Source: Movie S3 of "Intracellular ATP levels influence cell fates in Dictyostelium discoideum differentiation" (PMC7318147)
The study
The authors ask what distinguishes Dictyostelium amoebae that later become stalk cells from those that become spores. They sort cells by a marker gene, measure ATP, image ATP sensors in living cells during development, and use inhibitors of ATP production.

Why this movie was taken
To follow individual cells and their ATP signal through early development, starting from vegetative amoebae placed in starvation buffer. Cells expressing the ATP sensor DicMaLionG (green, brighter with more ATP) were mixed at 1–5% with unlabelled wild-type Ax2 cells, which are not visible here, in a small well under agarose that flattens the multicellular body. Single panel: maximum-intensity projection of confocal z-stacks, 20× objective, every 3 min; clock in hours:minutes. Coloured spheres mark tracked cells and lines their paths, added in Imaris; colour gives sensor intensity at each time point (red high, blue and green low). Scale bar 100 µm in the matching figure.

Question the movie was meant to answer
How do individual cells with different starting ATP signals move during early development, and what happens to their signal over time?

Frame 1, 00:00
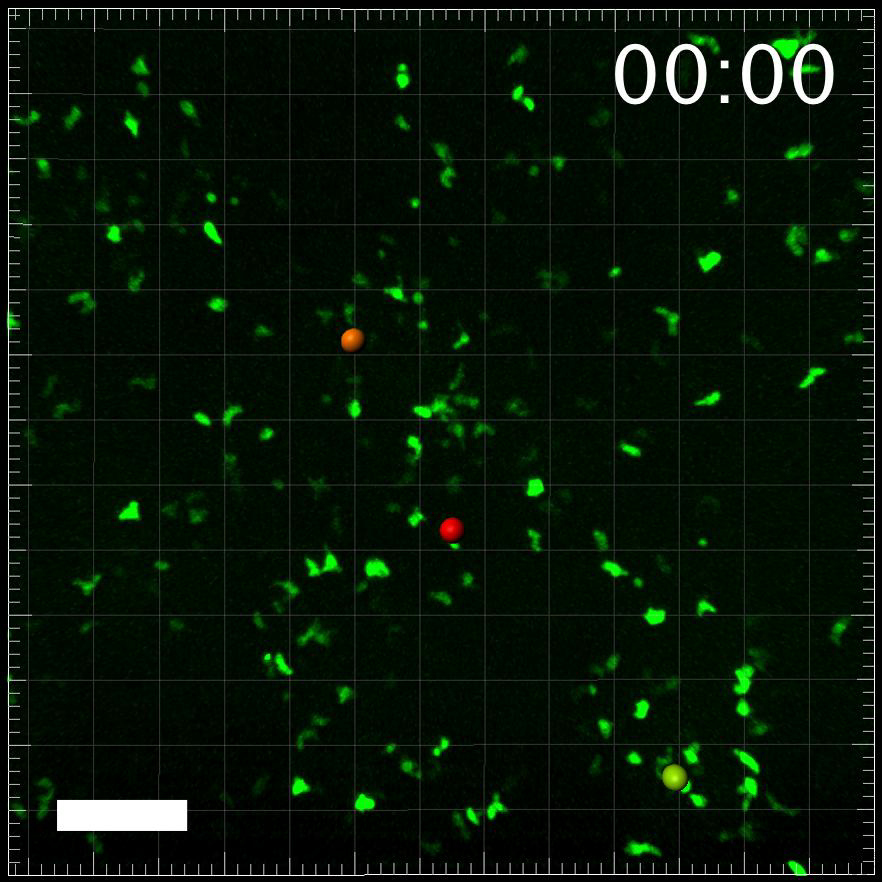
Starved *Dictyostelium* amoebae are about to turn from independent feeders into one multicellular body, and here they are still single cells spread through the well. In earlier work, starvation shuts down growth and induces the cAMP receptor and adhesion proteins. Cells then relay cAMP pulses, crawl toward the source, stream into mounds and sort into prestalk and prespore populations that become stalk and spores. Actin-driven crawling and biosynthesis both consume ATP, which mitochondria must supply largely from the cell's own reserves once food is gone. The experiment asks whether ATP differences among amoebae precede their later positions and fates.

Only the 1–5% of cells carrying DicMaLionG are visible, so the gaps between them are presumably filled by unlabelled Ax2 cells. The labelled cells are irregular or short and elongated, point in many directions and show no common centre. A few sit close together, but nothing yet shows that they are streaming. Their sensor signal already varies widely, and the three tracked cells start at high, fairly high and intermediate levels. This probably includes real ATP differences, but because DicMaLionG reports by intensity alone, sensor expression and cell thickness or depth could also contribute. Changes within each tracked cell will therefore be more informative than this single comparison.

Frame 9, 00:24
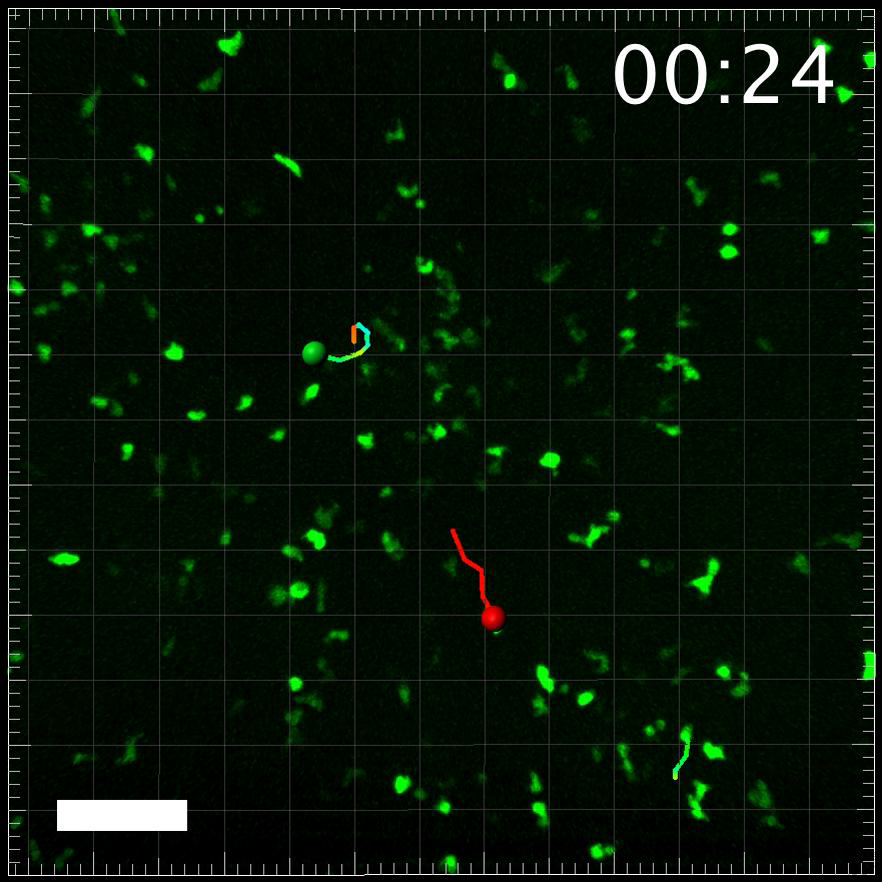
The amoebae are still crawling as independent cells, with no sign yet of a shared chemotactic cue. The highest-signal cell advances about 75 µm, mostly in the first 9 minutes, and then slows. The second turns through a hook and heads off another way, while the third makes a shorter move in a third direction. Neighbours also shift and change shape without lining up, as expected for actin-driven random motility. In other work, synchronized cAMP waves begin only around 4 h after starvation (PMC10027319).

Signal is not a fixed property of each cell. The second cell falls from fairly high to low between 3 and 6 minutes while it moves only about 4 µm. It then jumps to above intermediate at 18 minutes, and settles near intermediate during its fastest crawling. The first stays at the top of the scale, which could hide small changes. Because ATP turns over quickly, a brief imbalance between use and mitochondrial supply is plausible, but changes in cell shape or depth could also contribute. The third cell dims early; it carries no marker now, so its current level is unknown.

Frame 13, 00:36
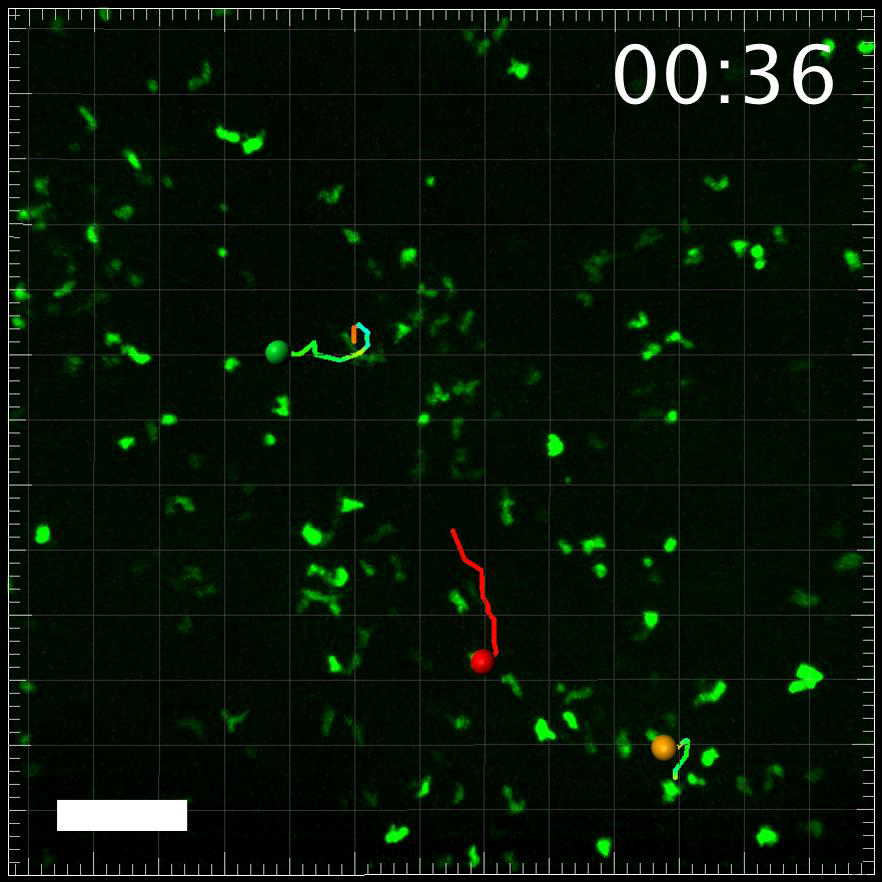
The amoebae are still exploring individually, and their sensor signals change on separate schedules, which argues against one field-wide shift in metabolism or a shared cAMP wave. The highest-signal cell covers about 35 µm, mostly in the first 6 minutes, then turns and slows while staying at the top of the scale. The second makes a brief detour and resumes its earlier heading, with its signal varying only slightly around an intermediate level. Neighbours extend, compact and briefly touch without forming a stream.

The third cell, marked again at 00:27, climbs from low-intermediate to fairly high by 00:30 and largely holds that level as it turns and creeps forward. Less crawling could spare ATP, but the second cell's dip while moving and the first cell's high signal at both speeds show no simple link between speed and ATP. Rounding or overlap with close neighbours could also brighten this projected signal, so a real ATP rise is only probable.

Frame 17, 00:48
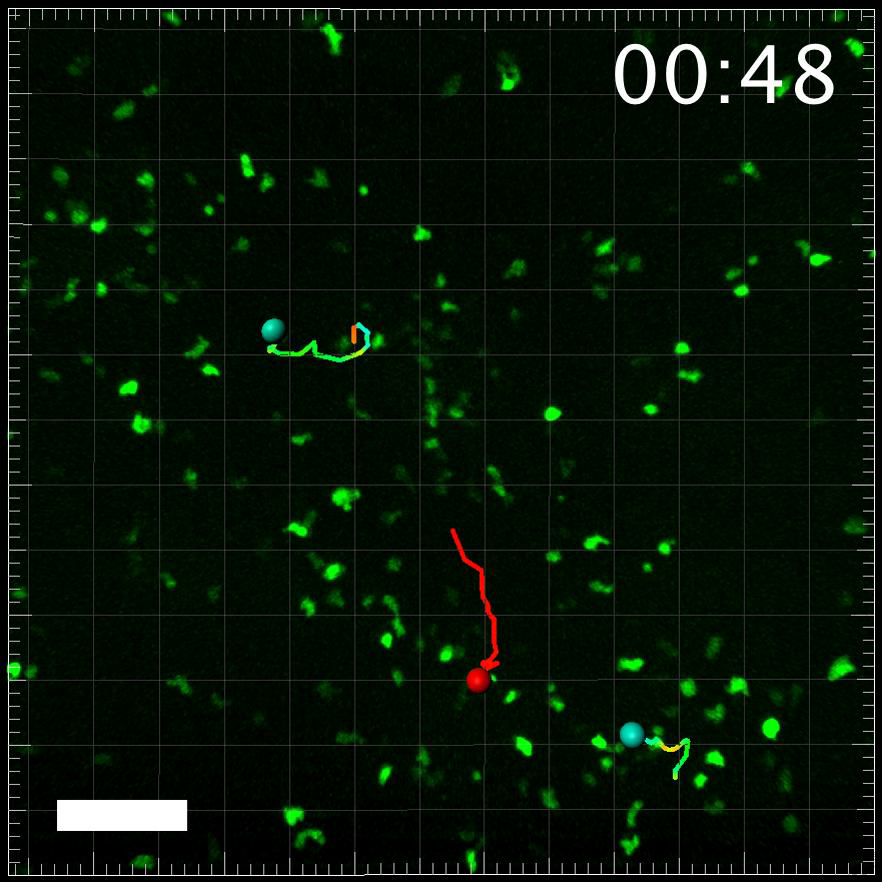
The third cell's high signal proves temporary, so at this stage ATP level, if that is what the sensor tracks, behaves more like a changing physiological state than a fixed trait. The cell falls from fairly high to low-intermediate between 00:36 and 00:39, then reaches low by 00:45. It keeps creeping the same way throughout, about 25 µm in all, so the fall does not follow a burst of speed and the idea that slower crawling spares ATP gains no support. A brief mismatch between supply and other ATP-using work is possible, as is loss of overlap with the labelled neighbours it passes.

The second cell nearly stalls, brightens slightly at 00:42, then sidesteps about 15 µm and dims to low-intermediate. The first dithers almost in place, probably protruding in competing directions, yet stays at the top of the scale. These differing time courses, and neighbours still scattered without streams, again suggest cell-by-cell regulation before any visible aggregation.

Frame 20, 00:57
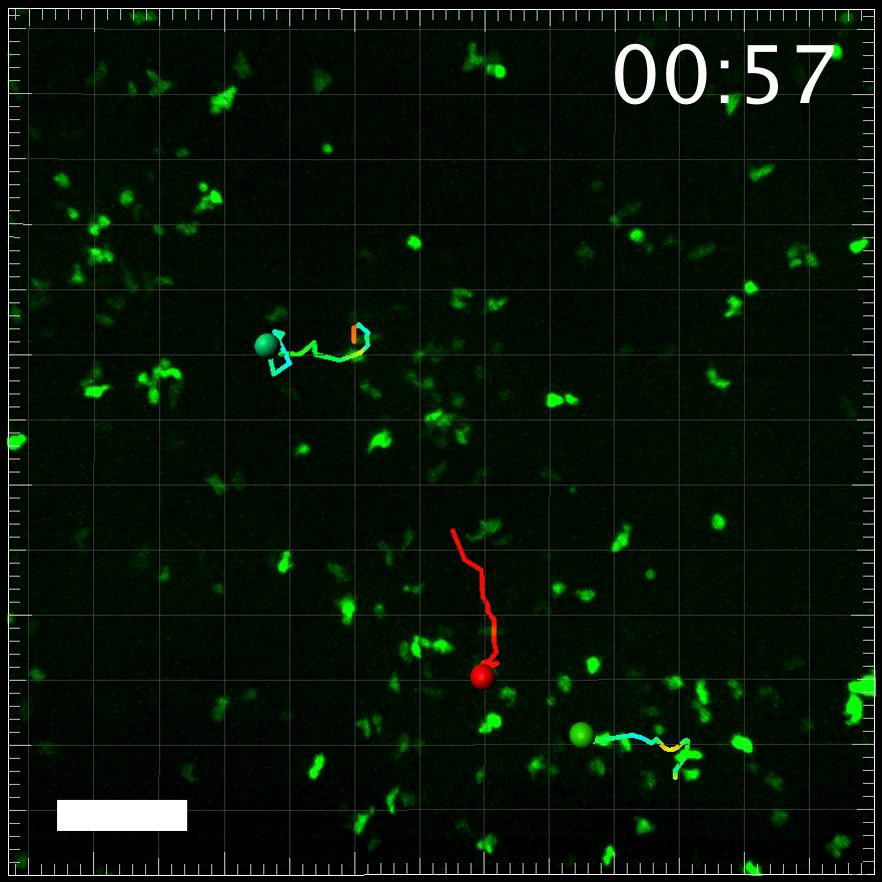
The amoebae are still exploring individually, and the third cell's signal recovers, so its earlier fall was reversible. It continues the same way for about 40 µm, fastest in the first 3 minutes. Its signal rises from low at 00:48 to intermediate by 00:54 and holds there as it slows. Lower actin demand or a catch-up in mitochondrial supply could restore ATP. The same cell dimmed earlier without speeding up, though, so any link to speed is weak, and it passes close to a labelled neighbour that could add signal.

The second cell doubles back and loops through about 60 µm of path but ends only about 10 µm from where it began, as expected when new protrusions take over without a persistent external gradient. Its signal stays low to low-intermediate, brightening slightly toward the end. The first cell barely moves and remains at the top of the scale. A few labelled neighbours touch in small groups, but no stream or common heading has appeared.

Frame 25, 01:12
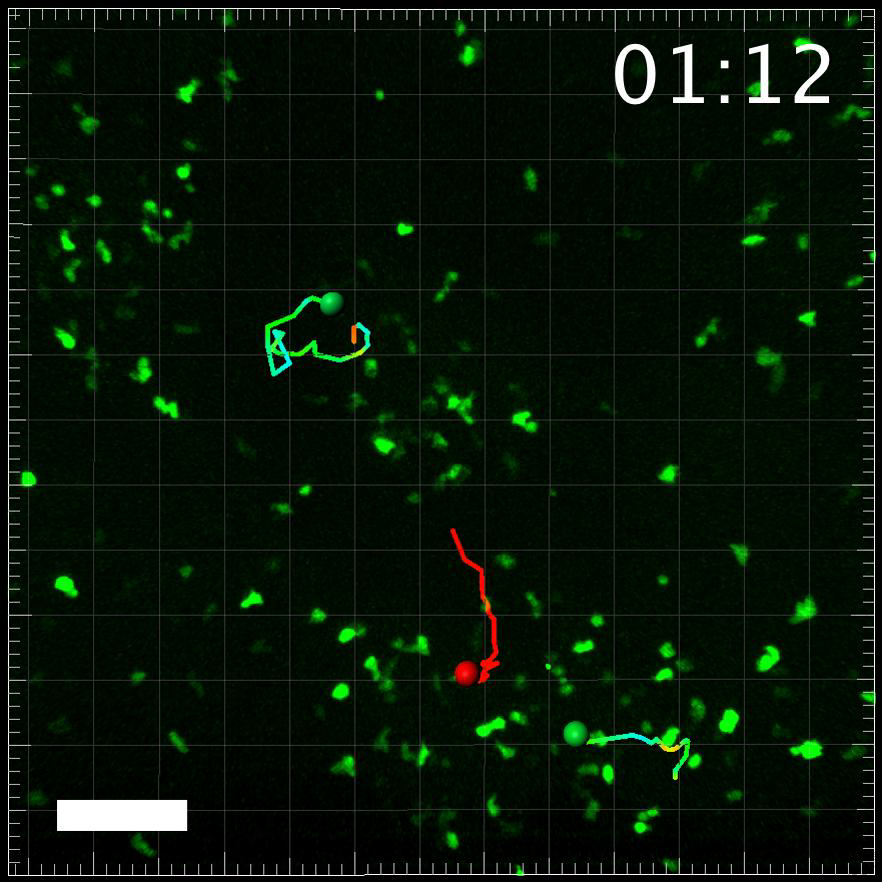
The amoebae are still wandering individually, and the third cell shows that signal can rise and fall while crawling stays almost stopped. It brightens from intermediate to fairly high by 01:00, then fades stepwise to low-intermediate by 01:12, all within about 10 µm. Stalling alone therefore does not keep the signal high. Either ATP supply and other ATP-using work shift on their own schedule, or the cell briefly rounds up, thickening the projected sensor layer, and then flattens; the marker hides its shape.

The second cell turns back and makes a persistent run of about 70 µm toward the area it started from, quickest around 01:03, while its signal wavers between low-intermediate and intermediate without a lasting drop. The first shuffles about 12 µm sideways and stays at the top of the scale. Bright labelled neighbours clustered at the field's edge appear to separate, suggesting that contacts are still transient, before the stable cohesion of aggregating cells.

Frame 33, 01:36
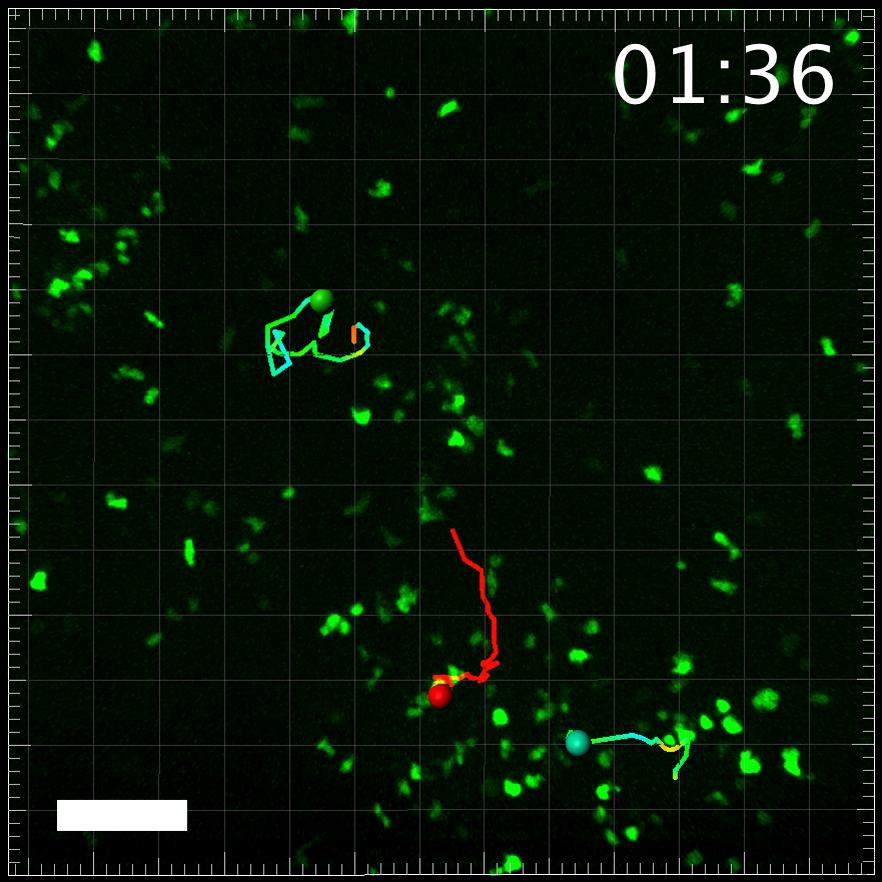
The amoebae have still not started to aggregate, and all three tracked cells now make little headway. The first creeps about 25 µm by 01:21, then shuffles almost in place. The second backtracks roughly 25 µm, mostly in the first 3 minutes, then returns close to its starting point by 01:36. The third stays within about 10 µm, extending a stall that began near 00:57. Protrusions probably keep competing without an outside cue to choose among them. Labelled neighbours still change places, and none of their brief groupings becomes a stream.

The third cell's signal brightens slightly near 01:27, then slips to low by 01:36 without a new run. ATP use other than crawling, such as biosynthesis, could contribute, as could flattening. The second wavers between low-intermediate and intermediate, while the first remains at the top of the scale. That gap has outlasted the others' fluctuations, which suggests a stable difference between cells, either in average ATP or simply in sensor expression.

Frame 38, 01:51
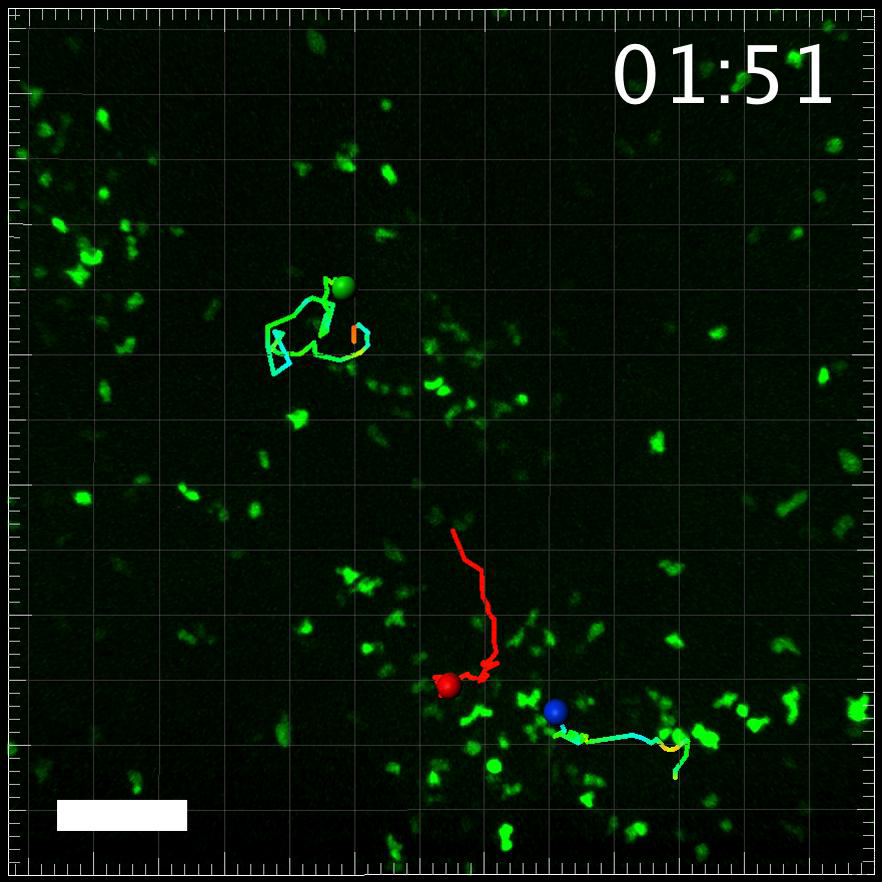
The amoebae are still in the solitary phase, and the third cell now reaches the lowest signal of any tracked cell so far. It brightens from low to intermediate by 01:39 as it edges forward, holds that through 01:42, dims again by 01:45, and is at the bottom of the scale by 01:51 after turning and creeping about 15 µm. It also brightened while moving, so the modest crawling does not readily explain the fall. ATP supply may be slipping behind other demands, or the cell may have thinned or changed depth; its marker is missing at 01:48, so how abruptly it fell is uncertain.

The second cell wanders about 20 µm net and stays near intermediate, while the first shuffles about 10 µm at the top of the scale. The gap between the first and third cells thus widens before any aggregation. Bright neighbours near the third cell's starting point briefly line up in a short chain, then partly separate, so this is not yet a sustained stream.

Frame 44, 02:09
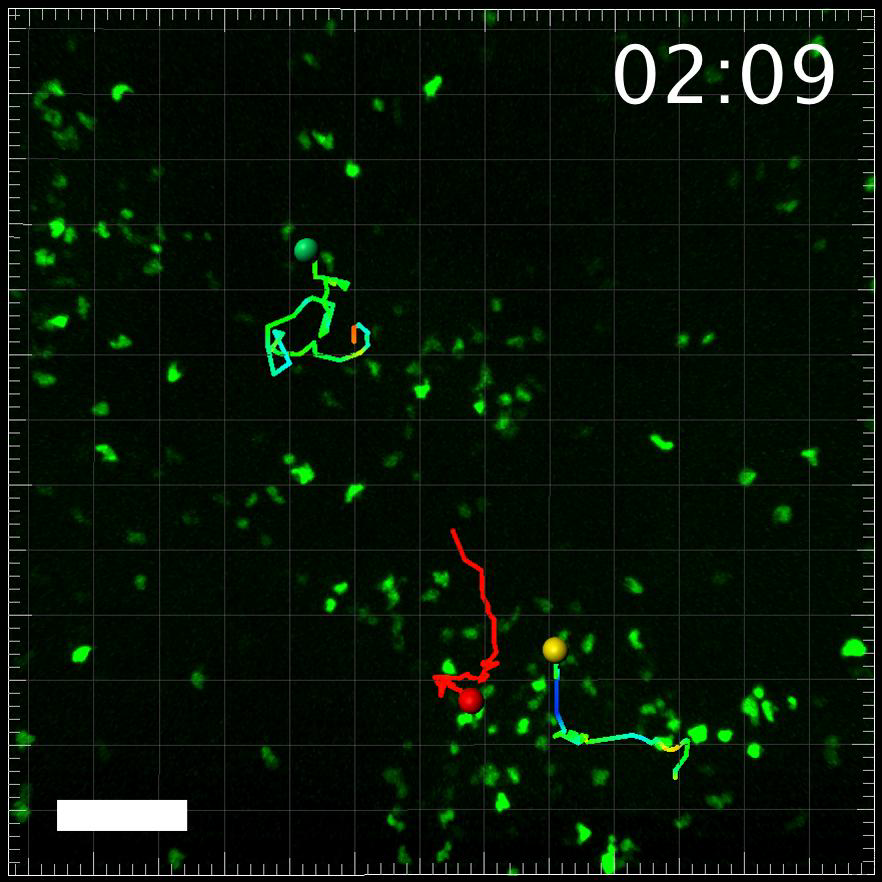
The third cell's signal rebounds from the bottom of the scale to the top, so the gap that had opened between it and the first cell was not fixed. It makes its quickest move, about 20 µm, in the first 3 minutes, when its signal is lowest. It then slows and brightens to intermediate by 02:00, dips slightly, jumps to the top at 02:06 and eases to fairly high by 02:09. This weakens the idea that its low signal reflects poor sensor expression. Slower crawling might let mitochondrial supply catch up, but so abrupt a jump could also come from rounding or overlap with a nearby labelled cell.

The second cell stays put until 01:57, then advances about 40 µm in bursts, near intermediate and dimming slightly at the end. The first creeps about 20 µm, still at the top. Bright neighbours near the third cell's starting point line up loosely around 02:03–02:06, then loosen again, so there is still no sustained stream.

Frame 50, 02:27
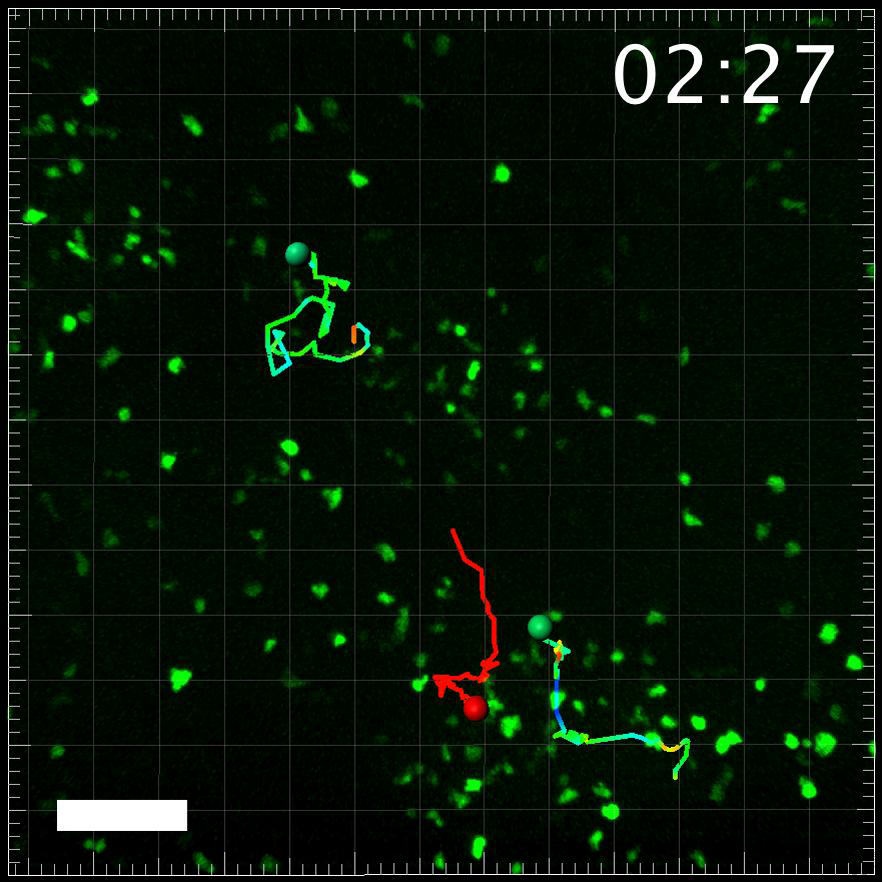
The third cell cannot hold its high signal. After brightening slightly by 02:12, it drops to low-intermediate within 3 minutes as it backs up about 10 µm. It then stays near that level through its quickest move, about 20 µm between 02:21 and 02:24. The fall thus precedes the faster crawling, and that burst brings no further drop, so actin demand is again a poor explanation. A fall this abrupt is as sudden as the rise at 02:06, which would suit a short spell of rounding or overlap at least as well as a swing in ATP supply.

The second cell shuffles near low-intermediate, with only a slight dip at 02:21. The first also barely advances and stays at the top of the scale, so only its lead is persistent. Beyond the third cell's starting point, widely spaced neighbours remain in a loose row through 02:27. Their steps have no common heading, so this looks like local crowding, not a stream, and the amoebae remain in the solitary phase.

